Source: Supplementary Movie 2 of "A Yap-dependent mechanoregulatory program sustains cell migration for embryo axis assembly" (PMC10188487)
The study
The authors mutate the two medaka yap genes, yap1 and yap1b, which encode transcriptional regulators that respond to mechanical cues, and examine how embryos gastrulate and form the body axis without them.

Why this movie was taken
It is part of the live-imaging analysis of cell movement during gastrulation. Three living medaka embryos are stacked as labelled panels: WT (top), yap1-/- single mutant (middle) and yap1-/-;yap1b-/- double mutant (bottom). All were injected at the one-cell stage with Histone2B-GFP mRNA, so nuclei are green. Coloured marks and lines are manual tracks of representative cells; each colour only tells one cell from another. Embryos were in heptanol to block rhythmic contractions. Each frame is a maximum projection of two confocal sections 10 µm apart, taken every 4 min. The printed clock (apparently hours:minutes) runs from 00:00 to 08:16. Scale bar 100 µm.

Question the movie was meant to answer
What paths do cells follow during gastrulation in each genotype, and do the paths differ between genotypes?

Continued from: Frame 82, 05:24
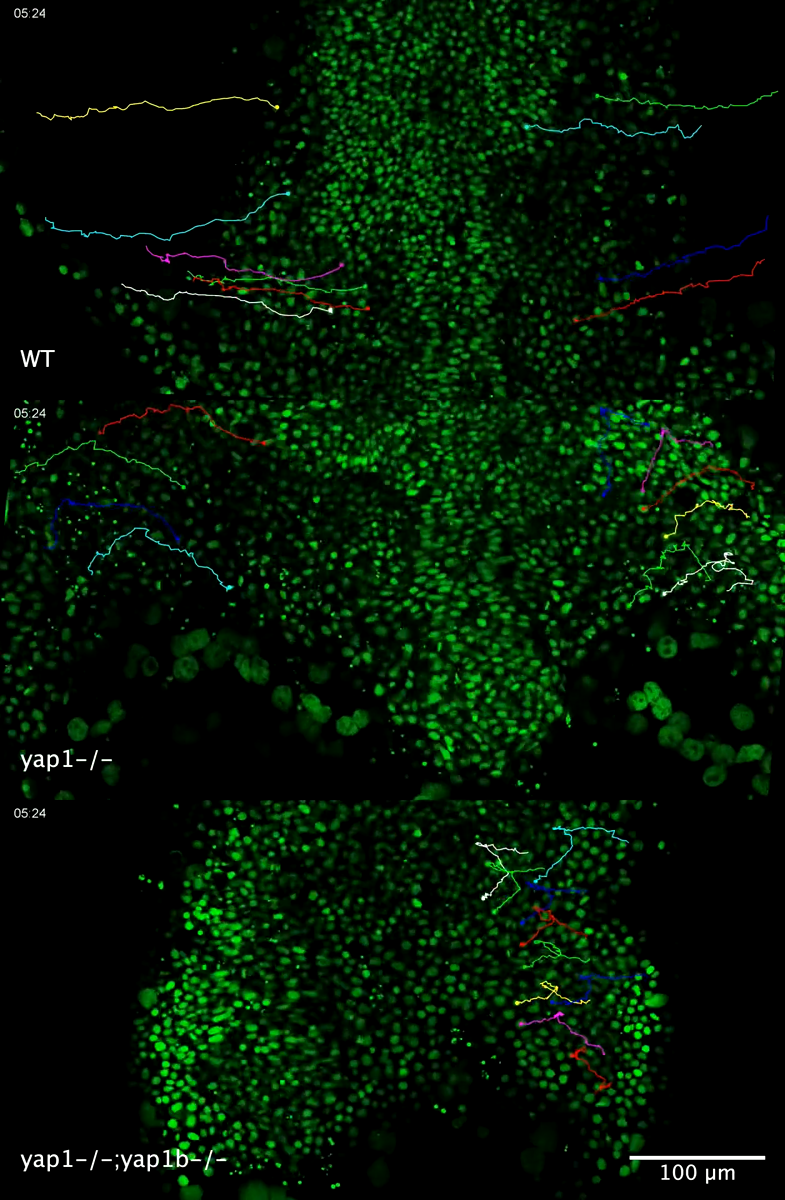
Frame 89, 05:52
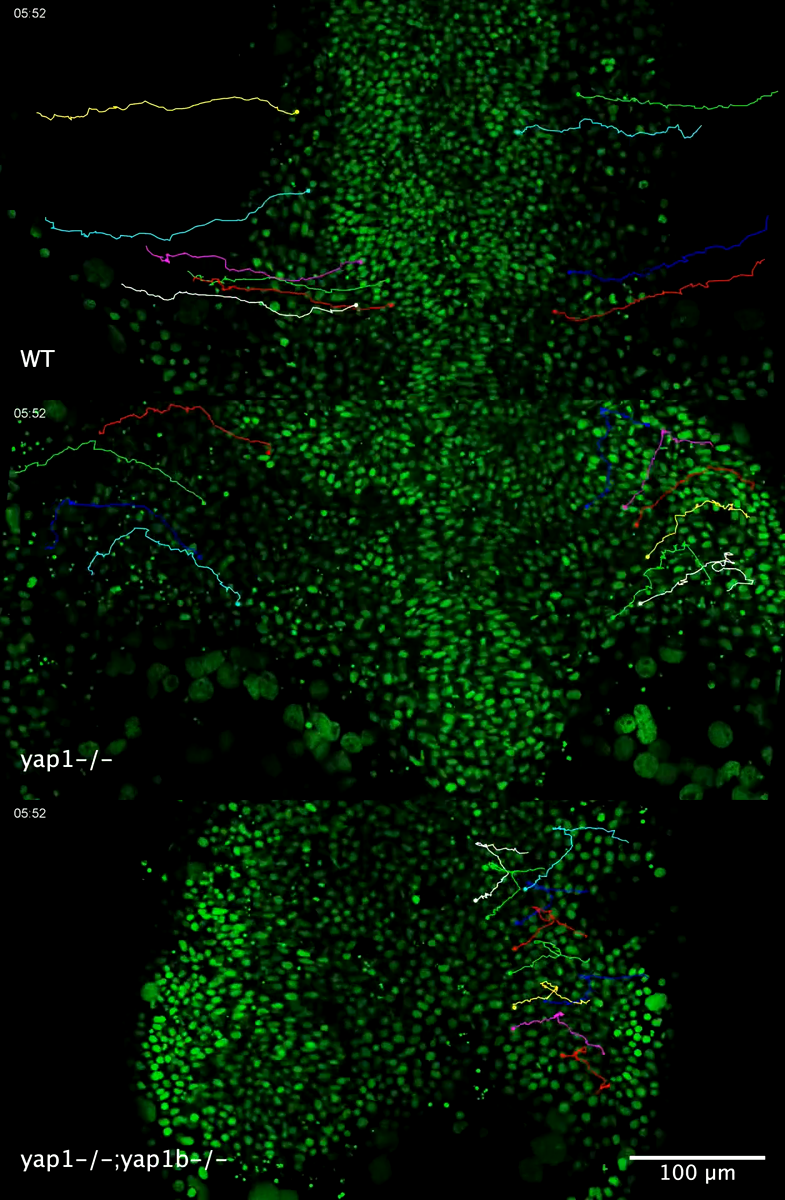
Wild-type convergence goes on from both sides. Most marked cells gain about 14 to 22 µm in 28 minutes along nearly straight paths. The cell already closest to the column on one flank slows to about 6 µm, probably because it is meeting densely packed tissue. At the head end the column narrows by about 20 µm, as expected if arriving cells are being incorporated, but its nuclei do not move apart along the axis. Extension has paused, so the incoming cells are probably packing or stacking instead of lengthening the tissue.

In the yap1 mutant, the previously stalled flank now moves more coherently. Most of its cells gain 12 to 19 µm inward, including the early looper, while bending along the axis. The opposite flank has become the uneven one, with two cells gaining about 15 µm and two only 4 to 6 µm. Yolk nuclei on both sides shift roughly 9 µm inward and 15 µm along the axis, so the underlying layer shares much of this motion. The column tip advances no farther than they do, which does not show extension.

Double-mutant cells creep inward, mostly by 3 to 8 µm, and the untracked band gains about 5 µm from the other side. The outermost scattered nuclei stay put, separated from the sheet by a clear notch at the end away from the gap, and no compact midline forms.

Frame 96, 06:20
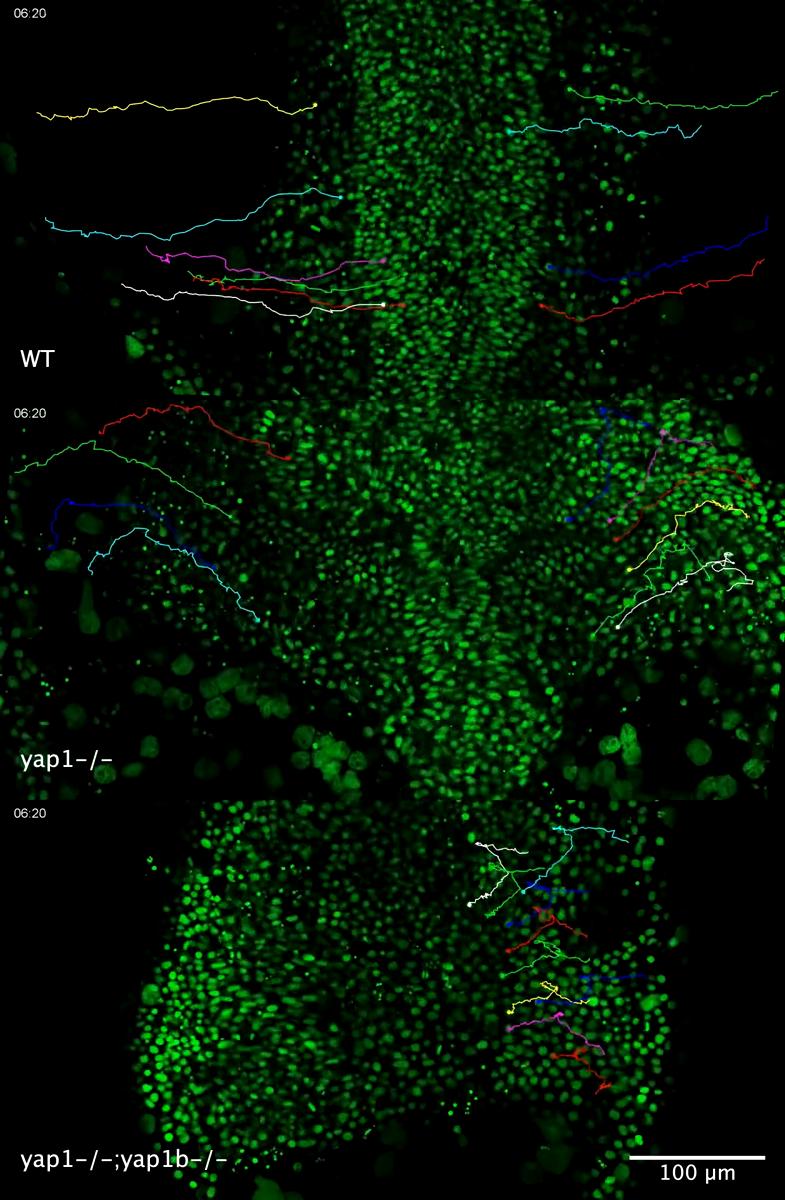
Wild-type cells keep converging, but the sides are uneven again: one flank gains about 13 to 24 µm in 28 minutes, except a cell already at the column (about 9 µm), while the opposite flank gains 7 to 15 µm. Near these cells the column's margin draws in by nearly 20 µm on the faster side and much less on the other. It is therefore narrowing, not just drifting. Dense tissue with sharp edges now fills the column along the whole field, and since it still does not lengthen, cells are probably packing into a thicker, cohesive axis.

The yap1 mutant now converges on both sides: marked cells gain about 11 to 20 µm inward while travelling 5 to 18 µm along the axis. Yolk nuclei on the formerly stalled flank shift about 9 µm inward and 13 µm axially, so shared displacement contributes. Its late recovery suggests delayed or poorly coordinated convergence, with Yap1b perhaps compensating.

Double-mutant cells creep inward by only 2 to 7 µm. The outermost scattered nuclei hold, while the edge of the sheet draws in by about 9 µm at the end away from the gap. It remains a broad sheet, without a compact midline.

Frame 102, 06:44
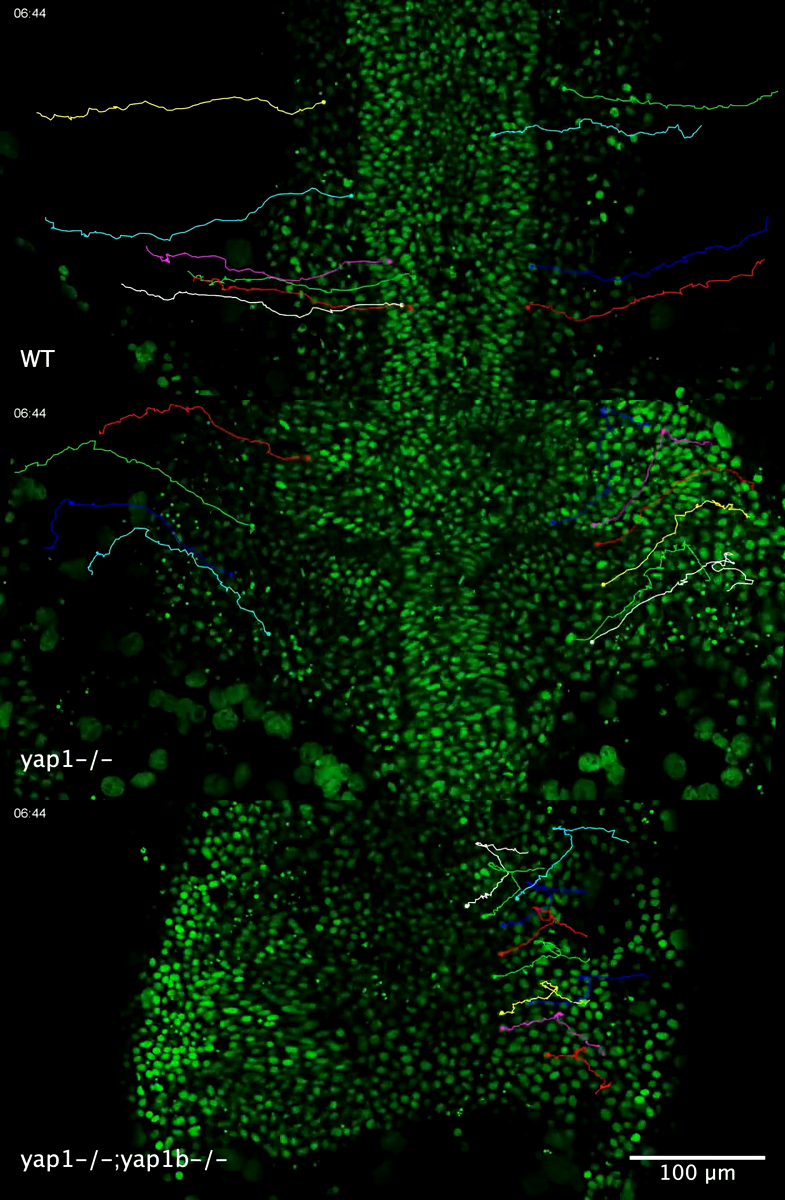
Wild-type convergence is slowing as cells reach the axis. In 24 minutes most marked cells on one flank gain only about 4 to 8 µm, with one at 13, while most opposite gain about 12 µm. The outermost marked cells also slow, so crowding at the column cannot be the whole explanation. Both column margins still draw in, by about 4 to 11 µm, consistent with continued packing and intercalation.

The yap1 mutant now matches or exceeds this pace: its steadier flank gains about 8 to 16 µm inward, and the formerly stalled flank 12 to 20 µm. Yolk nuclei near the latter move about 14 to 18 µm inward and 14 µm along the axis, so this catch-up may largely reflect shared displacement. Elongated nuclei still lie across the column, as expected for mediolateral alignment, and its tip reaches the field edge.

Double-mutant cells creep inward by 1 to 7 µm. The sheet's edge at the end away from the gap moves in with them, by about 7 µm, while the outermost scattered nuclei stay behind. The sheet remains broad, with no compact midline.

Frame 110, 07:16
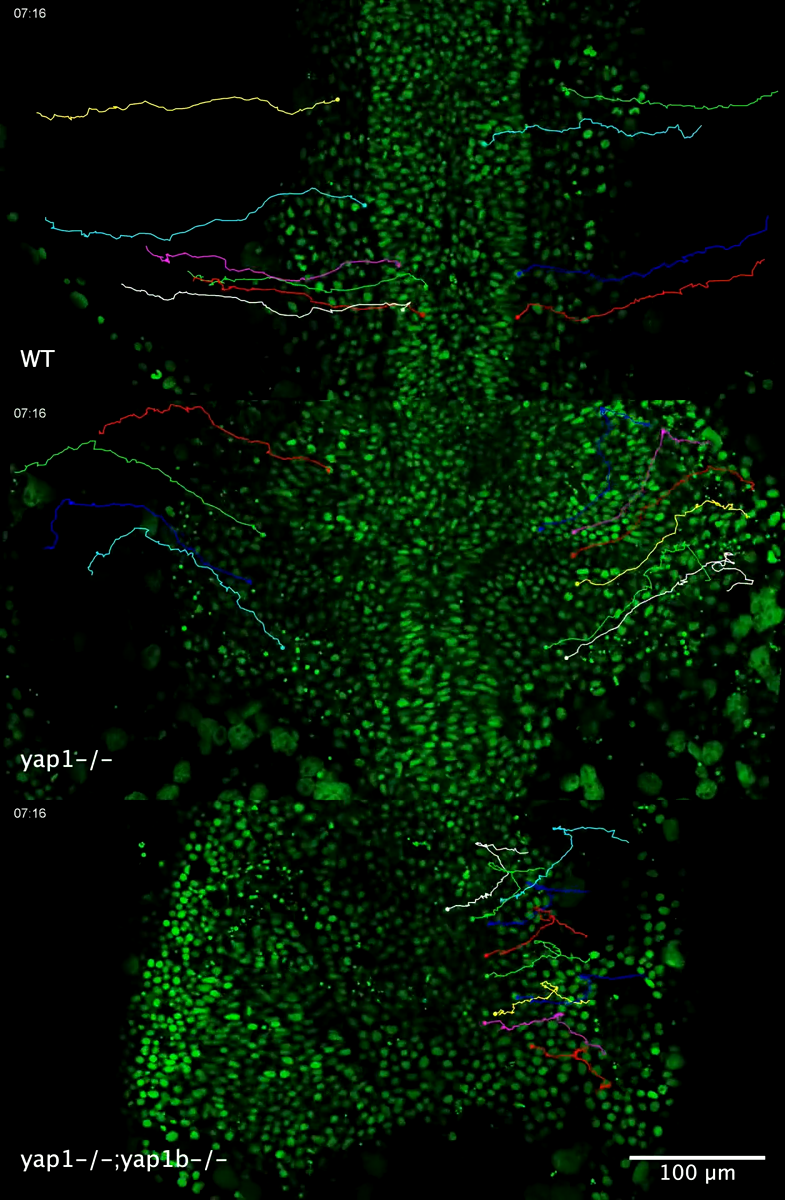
Wild-type convergence has entered a slow, late phase. Most marked cells gain only about 6 to 12 µm in 32 minutes, and one that has reached the column nearly stops. The axial column still narrows from both sides, by roughly 10 µm in total, so compaction continues as the supply of inward movement declines, probably with intercalation. Axial nuclei also begin to move apart along the axis again, by about 9 µm across the field, so extension is resuming.

The yap1 mutant now converges faster than the wild type. Cells on the flank that once stalled gain about 8 to 19 µm inward, and those opposite 8 to 16 µm. Yolk nuclei beside the first flank move inward by as much, about 14 to 20 µm, and those opposite by about 9 µm, so cells and yolk layer travel together and the cells' own contribution cannot be separated here. Loss of yap1 still looks more like delay and poor coordination than an inability to converge.

Double-mutant cells pick up slightly, mostly gaining 4 to 15 µm. The opposite band drifts about 2 to 5 µm the same way, which there is outward, so a small part of the gain may be sideways displacement. The broad sheet persists, with no compact midline.

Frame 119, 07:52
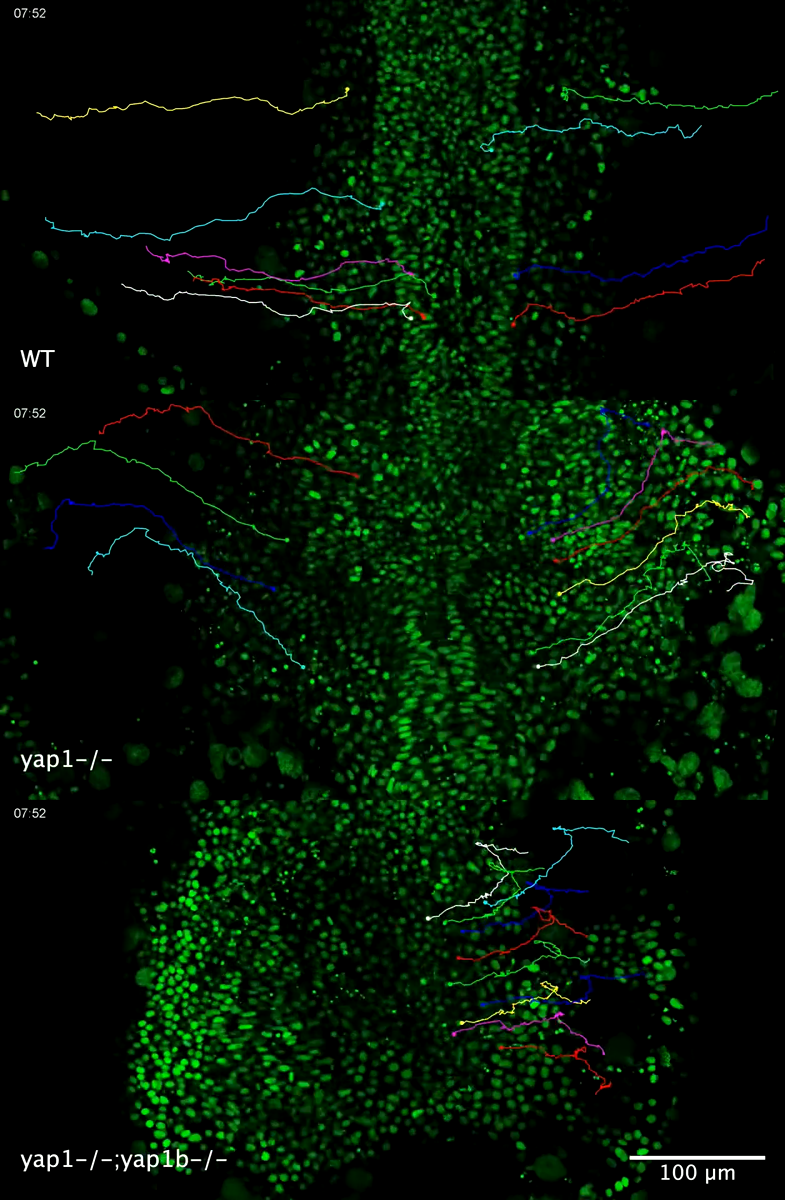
Wild-type convergence is nearly finished. On one flank, outer cells still gain about 8 to 13 µm while those at the column gain 6 µm or less and partly turn along the axis. The opposite flank has almost stopped, and its column margin hardly moves.

The yap1 mutant is still converging, by about 15 to 20 µm on one flank and 9 to 21 µm on the other. Yolk nuclei beside the latter move inward by a similar amount, so shared displacement remains possible there. Its column is now also stretching: nuclei at the head end stand still while those near the tail end advance about 10 µm. Two bands of transversely elongated nuclei flank a cleft in the column, perhaps midline tissue separating.

Double-mutant cells make a late collective surge, about 13 to 26 µm inward, their fastest sustained movement since the first hours. The untracked band moves inward too, by about 9 µm, so for once both sides converge on the middle of the sheet. The outermost nuclei beside the tracked cells stay put and the gap between them widens, and a nearby yolk nucleus shifts about 13 µm with the cells. Opposed movement rules out simple drift. Without Yap, cells therefore retain the capacity to converge late, yet they still form a broad sheet roughly three times the wild-type column's width, and it does not lengthen appreciably.

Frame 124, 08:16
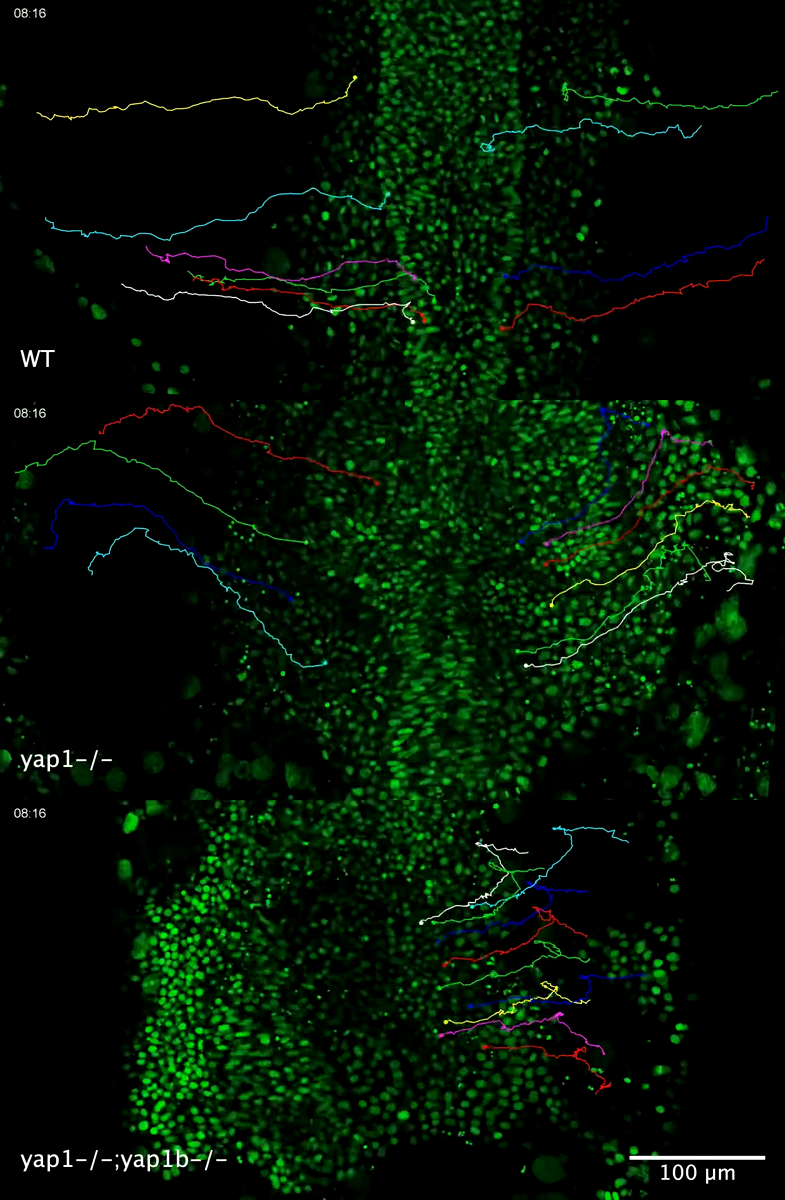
Wild-type convergence has largely run its course, while extension continues. Nuclei at the head end of the column and two flank cells there move about 6 to 9 µm headward, as nuclei at the other end shift about 3 µm tailward. Only two marked cells still gain about 8 µm inward. Column nuclei no longer lie mainly across the axis, which fits intercalation drawing to a close, though a different layer is now in the slice.

The yap1 mutant keeps converging, by 13 to 16 µm on one flank and mostly 5 to 9 µm opposite. Transversely elongated nuclei still fill the column in two bands beside a midline cleft, so its rearrangement is probably less complete than in wild type.

The double mutant's surge eases, with most cells gaining 5 to 14 µm, and the tissue remains a broad sheet.

Over eight hours, tracked cells travelled roughly 155 to 255 µm inward in wild type, 95 to 215 µm in yap1 mutants, and 80 to 130 µm in double mutants. Motility persists without Yap, but sustained direction suffers, with Yap1b probably compensating partly for Yap1. Starting positions differ, and nuclei cannot reveal the cause.

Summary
The medaka embryo builds its axis by converging lateral cells toward the midline, where packing and probably intercalation narrow and lengthen the tissue. In wild type, cells on both flanks move inward along nearly straight paths from the start. The axial column narrows by 02:52 and lengthens by about 12 to 14% per hour until about 04:15. Lengthening then fades to a pause at 05:24 to 06:20, while a broader dense tissue, possibly neural, comes into the slice from the head end and narrows from over 200 to about 105 µm. Convergence has largely ended by 08:16, with extension resumed.

The yap1 mutant forms an axial column with transversely elongated nuclei, but it lengthens by only 3 to 5% per hour at first, and convergence is uneven. Some cells on one flank loop, stall or turn along the axis until about 05:00. That flank then recovers. Both flanks still move inward at 08:16, after wild type has slowed, and the column stretches faster near the end.

Double-mutant cells move inward for about two hours, stop or slide back between 02:04 and 03:32, creep until about 07:00, then surge near 07:52. The sheet narrows but does not lengthen appreciably, and never forms a compact column. Motility and some convergence therefore persist without Yap, but convergence is not turned into an extending axis.

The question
The paths differ, and the movie shows this clearly for these three embryos. At 08:16, wild-type tracks are long, nearly straight and mostly end at or near the column. The yap1 tracks arch along the axis, and one flank carries early loops (02:52, 05:24). Double-mutant tracks zigzag and are shorter, at 80 to 130 µm inward against roughly 155 to 255 in wild type and 95 to 215 in yap1 mutants.

For genotype effects the answer is only partial. One embryo represents each genotype, the tracked cells were hand-picked, only one double-mutant flank was tracked, and starting distances from the midline differ. Both mutant fields include large yolk nuclei beyond the cells, while the wild-type field does not at first, so axial level or stage may differ. Nuclei alone cannot show why direction is lost.

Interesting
When double-mutant tracks reverse at 02:04 to 03:32, the whole sheet swings toward them: nuclei in its middle and on the untracked side travel farthest, and yolk nuclei follow less. The tracked cells are probably pushed or carried by the other flank across a poorly anchored sheet. I am confident of the swing but not of its cause. In zebrafish, loss of Yap1 and Wwtr1 impairs fibronectin assembly [PMC5773182], which would fit weak anchorage. Laser cuts and matrix imaging in several embryos would test this.

In the yap1 mutant, one flank recovers late, and nearby yolk syncytial nuclei often move with the cells, by as much as 14 to 20 µm at 06:44 to 07:16. Yap1b may compensate, or the yolk layer may carry cells passively. The shared motion is clear, its origin uncertain. Separate labels for the two layers, plus lowering yap1b dose or ablating yolk microtubules, would separate these ideas.

A dense band of rounded nuclei persists on the untracked double-mutant flank through 08:16, though it does creep inward at 04:52 to 05:52 and again near 07:52. These cells may leave slowly or keep a lateral identity, though tilt or focal depth could exaggerate the band. I am fairly sure it persists, unsure what it means. In a companion wild-type movie, the GTIIC::GFP reporter is brighter in lateral bands than at the midline, so lateral cells are where losing Yap activity should matter most. Deeper stacks, tracking on both flanks and mesoderm markers would help.

